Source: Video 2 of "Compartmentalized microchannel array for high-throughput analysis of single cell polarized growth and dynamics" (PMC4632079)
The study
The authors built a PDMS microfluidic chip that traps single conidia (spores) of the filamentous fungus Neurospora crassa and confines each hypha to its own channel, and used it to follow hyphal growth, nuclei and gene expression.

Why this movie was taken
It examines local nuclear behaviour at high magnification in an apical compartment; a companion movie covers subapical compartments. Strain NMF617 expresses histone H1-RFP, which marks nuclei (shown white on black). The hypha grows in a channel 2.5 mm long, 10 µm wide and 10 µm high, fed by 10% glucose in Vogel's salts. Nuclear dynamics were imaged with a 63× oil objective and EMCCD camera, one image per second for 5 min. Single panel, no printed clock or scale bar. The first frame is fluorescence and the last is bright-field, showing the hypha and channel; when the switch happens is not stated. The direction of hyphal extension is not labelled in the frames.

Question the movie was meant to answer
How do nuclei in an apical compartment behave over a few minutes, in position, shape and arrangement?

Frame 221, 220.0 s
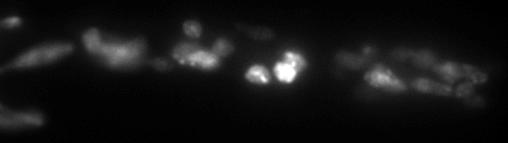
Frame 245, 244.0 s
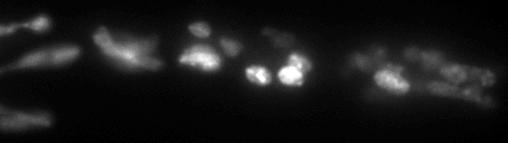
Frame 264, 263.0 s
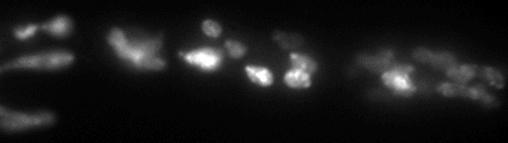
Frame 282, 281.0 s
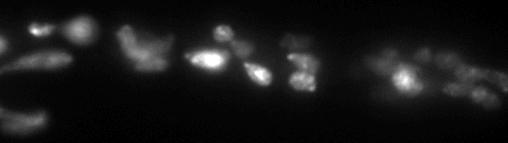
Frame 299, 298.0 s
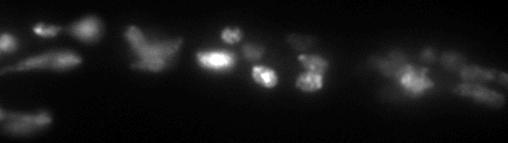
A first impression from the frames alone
One nucleus switches its pointed, dot-bearing end from front to rear, and stalls exactly while the rear point exists. Seen: for much of 91-162 s this nucleus carries a dense beak at its forward end and advances steadily. At 205-222 s the forward spot becomes a bar. By 231 s a second dense spot appears at the opposite, rear side, and by 257-282 s the rear is a sharp point with a bright tip while the main dense mass stays near the front. Its forward creep stops from about 231 to 282 s while the upper nucleus passes it, and resumes as the rear point blunts by 291-298 s. The notes stress lasting forward polarity and do not link this second pole to the stall. Inference: the pulling site may have changed sides, the nucleus may have two attachment sites in a tug of war (for example after spindle pole body duplication), or an axial chromatin bar between two spots may be a very early mitotic sign. Histone alone cannot decide.

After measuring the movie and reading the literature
One fungal nucleus stalls with its back pointed
In a growing Neurospora hypha, a dense spot crosses one nucleus from front to back, the nucleus then stops for about 50 seconds with its back drawn to a point, and it moves on as the point pulls in; five similar spot switches in other nuclei brought no stall.

The case rests on one nucleus, and the general form of the claim failed its test. Of 6 front-to-rear spot switches found automatically in advancing nuclei (4 here, 2 in Video S3), only the target's was followed by a stall. Cause cannot be tested with histone alone.

What is seen is nevertheless clear. Nuclei near the tip creep forward together. The small bright one does so at 0.28-0.55 px/s, about 2 µm/min on a scale inferred from channel width, then stops for some 50 s and slips slightly back before restarting near 280 s. Most neighbours keep moving, so this is not stage drift, and no frames repeat.

The rear point is real, but its spot does not simply appear at the back. From about 196 s a bright spot is resolved beside the front one and crosses the nucleus, from +3.75 px ahead of centre at 199 s to -9.75 px behind at 232 s. I first read this as tumbling, because interior texture moved rearward at every position. Masking both spots removed most of that: in 212-231 s the rest moves at -0.034 px/s, within the control range, though in 198-212 s it still moves at -0.102, outside it. So the spot seems to travel largely relative to the other chromatin, perhaps after a small roll; tumbling is weakened, not excluded.

The order is suggestive. The spot turns back in the lab frame at about 212 s, the nucleus halts at about 230 s, and the back is drawn out (aspect ratio 1.4 to 1.9). Stall and point do not coincide exactly: slowing begins earlier, and motion resumes while the point is long. From 285 s the rear spot advances at 0.77 px/s against 0.46 for the nucleus, as a released tail would. A rear attachment is an inference.

A shared event may contribute: a left-hand neighbour slows, trails a dot and pulls in its rear at about the same time, and most nuclei speed up at 285-298 s. Another keeps a rear dot while moving. Spot position follows velocity weakly in S3, but not here without the target.

The paper reports pyriform nuclei moving unidirectionally and plots none of this. Anchored, trailing and tumbling nuclei are known in Phytophthora, and rotating, pausing, pear-shaped ones in Neurospora fertilization. This is a new case of a known kind. Pole and centromere markers with fast z-stacks, over many switches, would decide it.

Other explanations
(1) Whole-nucleus tumbling, with a spot carried round: 25%. For: unmasked texture moved -0.15 to -0.26 px/s at all five positions in 212-231 s; masked texture moved in 198-212 s. Against: the 212-231 s movement disappears when the spots are masked, so the unmasked result was largely the spots themselves; the front spot stays near +7 to +9 px. Masking leaves 19 positions, mostly to one side, so a roll is weakened, not excluded.
(2) Two poles in a tug of war, or pole duplication: 15%. For: spots separate from about 5 to 15 px and end opposite each other, not explained by texture flow. Against: no condensation or division in the remaining 65 s; no pole marker.
(3) Shared cytoplasmic event or drag with passive shape change: 12%, and it may add to any of these. For: L slows (0.08-0.12 px/s, 220-260 s) and carries a rear dot, 'side' reads -0.43 px/s (245-260 s; diffuse object, template less reliable), most objects run at 0.38-0.70 px/s at 285-298 s, and L's rear edge advances 184 to 196 px at 280-292 s. Against: R, D, dimtop, V and far do not stall; U keeps a rear dot while moving.
(4) Second overlapping nucleus: 2%. The spot is traced inside the outline; dim nucleus D reaches the point only later.
(5) Drift, focus or repeated frames: 1%.

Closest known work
PMC6775453 (passages read; Phytophthora, an oomycete) is nearest. Same: some nuclei stay anchored while others flow past and 'stretch out sternward'; rare nuclei moving against the flow (1.5%) change direction 'by tumbling'; centrin marks the trailing end of round nuclei and the leading end of stretched ones; anchored nuclei can revert to passive round ones. Differs: organism, centrosome in place of spindle pole body, stronger stretching, no chromatin spot followed.
PMC8509652 (passages read; Neurospora fertilization). Same: H1-tagged nuclei rotate, pause, become pear-shaped when pulled backward and switch direction; earlier mutants link pear shape to microtubule motors. Differs: sexual cells, not an apical compartment.
PMC2794216 (Ramos-García 2009) and PMC5328618 could not be opened. The first is known here only through PMC8509652, which credits it with bulk flow plus brief forward and backward movements.
Left as new: one spot followed across one vegetative nucleus before a stall.

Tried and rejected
Went against the reading: spot switch as a predictor of stalling (1 of 6 events); whole-nucleus texture flow as proof of tumbling (-0.034 px/s once spots are masked, a check, replacing the unmasked result of); spot offset against velocity in the main movie without the target (0.05, p=0.47); mask tail-skew against velocity (rho 0.07, p 0.22 in S2; 0.14 in S3, samples not independent); lag of speed and rear length within the stall (no clean lag); exact coincidence of stall and point. Also rejected: drift, refocus, repeated frames and a second nucleus. Not possible here: pole or centromere markers, z-stacks, motor or microtubule inhibition.

